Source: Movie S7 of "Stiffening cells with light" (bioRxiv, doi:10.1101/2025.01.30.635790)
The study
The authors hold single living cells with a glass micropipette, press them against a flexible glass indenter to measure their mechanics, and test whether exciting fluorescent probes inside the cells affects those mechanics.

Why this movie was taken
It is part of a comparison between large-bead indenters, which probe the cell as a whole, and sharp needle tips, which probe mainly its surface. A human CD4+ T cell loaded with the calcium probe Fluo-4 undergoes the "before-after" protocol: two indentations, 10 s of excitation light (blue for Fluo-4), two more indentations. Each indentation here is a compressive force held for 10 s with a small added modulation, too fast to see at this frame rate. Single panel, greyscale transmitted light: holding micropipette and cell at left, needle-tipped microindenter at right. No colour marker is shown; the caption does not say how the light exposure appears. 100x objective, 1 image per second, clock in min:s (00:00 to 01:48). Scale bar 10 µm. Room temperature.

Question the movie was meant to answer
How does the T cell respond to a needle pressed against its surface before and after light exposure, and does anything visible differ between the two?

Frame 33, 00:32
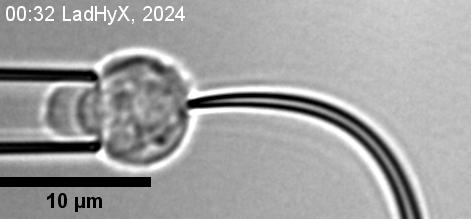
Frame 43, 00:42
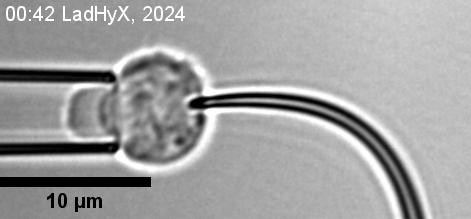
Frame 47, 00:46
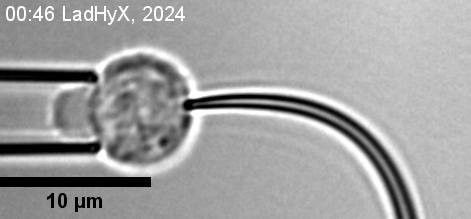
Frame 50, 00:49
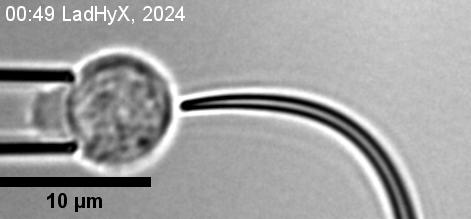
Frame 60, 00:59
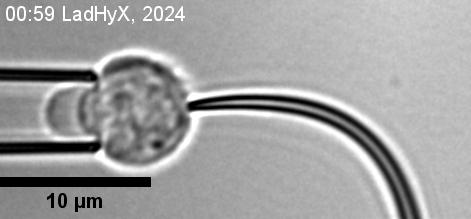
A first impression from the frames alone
The four holds converge on a similar final indentation, although hold 4 creeps far less. Seen: creep during the nearly steady holds is about 1.0, 0.8, 0.7 and 0.3 µm. Yet the tip-to-pipette distance at the end is similar in all four, within a few tenths of a micrometre by eye. Hold 4 starts with the tip already closer to that endpoint, because the loading ramp itself sinks the tip deeper. Hold 2 ends nearly as deep despite about 30% less needle bending. Inference: the small fourth creep need not mean a stiffer or light-altered surface. The deformation may have moved from the slow phase into the loading phase because strain from hold 3 had not fully recovered (the face rested a few tenths of a micrometre nearer the pipette). A shared endpoint could also mean the tip meets a stiffer layer, such as the nucleus, which fills much of a T cell (established). This mechanical memory is the main confound for a before-after comparison in one cell.

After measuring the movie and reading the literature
Fourth needle press sinks early, then creeps less
In one T cell pressed four times with a glass needle, the fourth press slid in little during the steady hold because the needle had already sunk further during loading; about a third of that head start matches a shift of the resting cell face, whose cause is unsettled, and the apparently shared endpoint depends on where depth is measured from and when each hold stopped.

What cannot be tested comes first. This is one cell with four holds, two before and two after light. No dark cell pressed by a needle is supplied, and none of the four other movies opened has a needle hold. The cause is therefore inference.

What is seen is clear. During the steady part of each press the pipette advanced 1.03, 0.88, 0.76 and then 0.36 µm, while the final tip-to-pipette distances lay within 0.28 µm. Hold 4 began 0.52 µm closer than hold 3. The first reader's numbers stand.

A shared final indentation does not. From each press's own resting face the end depths are 2.02, 1.58, 1.62 and 1.57 µm, so hold 1 is 0.4 µm deeper. Three of the four holds were still sinking when stopped, and hold 2 was speeding up. That argues against a stiff layer such as the nucleus, which cannot be identified here.

The memory idea is partly supported. Before hold 4 the face sat 0.19 µm nearer the pipette than before hold 3, about a third of the head start; the remainder is deeper sinking during loading. But the face also moved 0.24 µm without a press, between cycles 2 and 3, and moved outward across cycle 2. Drift is thus as large as the supposed stored strain.

I first thought light had weakened the cell's recovery, as in the paper's Figure 1 and Movie S1. Measured over six bands of the face, recovery is smaller after light in micrometres (0.27 and 0.40, then 0.17 and 0.15), but as a fraction of the press it is 0.65, 1.71, 0.48 and 0.59. Hold 4 is close to hold 1. I no longer make that claim.

Needle bending is a weak guide to force here. The supplement gives a 1 Hz modulation of ±30 pN about 100 pN, and the movie takes one image per second. Scatter within holds is 0.014-0.025 µm, against roughly 0.2 µm expected at random phase with a typical needle. Each hold is probably seen at one phase, so hold 2's lower bending need not be lower mean force.

The paper already reports the order effect with beads, and in dark CD4 cells cycle 4 is 12-23% stiffer than cycle 3. For needles it plots only contact stiffness, up 1.51-fold. What is left is a small single-cell case of known viscoelastic behaviour. The deciding experiment is four dark needle holds, with 400 Hz traces compared at equal own-zero depth.

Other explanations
1) Stroboscopic sampling of the force modulation (about 70% likely to contribute to the differences in needle bending). Supplement: Fmax 100 pN, ±30 pN, 1 Hz; movie 1 frame/s. With a typical 0.1 nN/µm needle random phase should give about 0.2 µm rms deflection; detrended in-hold scatter is 0.014-0.025 µm in 4 of 4 holds. Each hold is thus probably seen near one phase, so hold 2's lower bending need not be lower mean force. Untested: exposure time, this needle's stiffness and whether the modulation ran as stated. It could bias indentation by about ±0.1 µm, not make the 0.7 µm creep difference.
2) Aspiration drift or cell movement shifting the face (about 40% contributing): unpressed shifts up to 0.24 µm on the needle axis.
3) Photostiffening as the main cause (about 20%). For: late deflection/depth 0.34, 0.35 before and 0.47, 0.53 after light, ratio about 1.45, near the paper's 1.51. Against: phase-biased and a different quantity; loading slopes do not rise (0.67, 0.60, 0.57, 0.58, 4 points each); at 0.5 µm deflection depth is 0.45, 0.59, 0.51, 0.76 µm, deepest in hold 4; hold 3, also after light, creeps 0.72 µm.
4) Nucleus or other stiff layer (about 8%). Against: holds 1-3 do not plateau, hold 2 accelerates, hold 1 goes 0.4 µm deeper; nucleus not identifiable.
5) Tracking artefact (under 5%): shaft, tip and pipette are tracked separately, tip correlations 0.86-1.00.

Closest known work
Nearest: the source preprint 10.1101/2025.01.30.635790 (opened). Same: cell type, device, order-dependent response to repeated pressing, dark-rest controls. Different: stiffness values from beads, or modulated needle stiffness, not depth and creep in constant-force needle holds. What is left as new is only the per-hold depth and creep bookkeeping in one cell.
PMC4746699 (opened): same kind of profile microindentation; weak power-law relaxation at fixed indentation for at least 10 s; bead on endothelial cells, no paired-hold memory.
PMC6632168 (opened): six AFM indentations per position were very reproducible; keratinocytes, no hold or light.
PMC9815655 (opened): sequential compression of cancer cells; cites incomplete shape recovery after cyclic tension (Bonakdar, not opened).
PMC10225623 (abstract only): T cells as highly viscous drops with cortical tension.
PMC12342840 (abstract only): oxidative stress stiffens the cortex of cancer cells.
Markova 2024, the needle method cited by the source, was not found or read.

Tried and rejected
Light-weakened recovery: absolute recovery falls after light, fractional recovery does not clearly (0.65, 1.71, 0.48, 0.59), so demoted from my main explanation. Residual strain as the whole cause: covers 0.19 of 0.52 µm. Shared plateau or nuclear stop: unfinished creep, unequal own-zero depths. Softer loading after light: slopes rest on 4 points and nearly agree, so not kept. Upper-face and tongue tracks jump at some frames and are not main evidence. S3 rest lengths: dark-cell edge fits jump by up to about 10 px, no conclusion. S4 and S8 inspected, beads without a hold, not measured. Searches 24-26 and 28 gave mainly irrelevant papers.

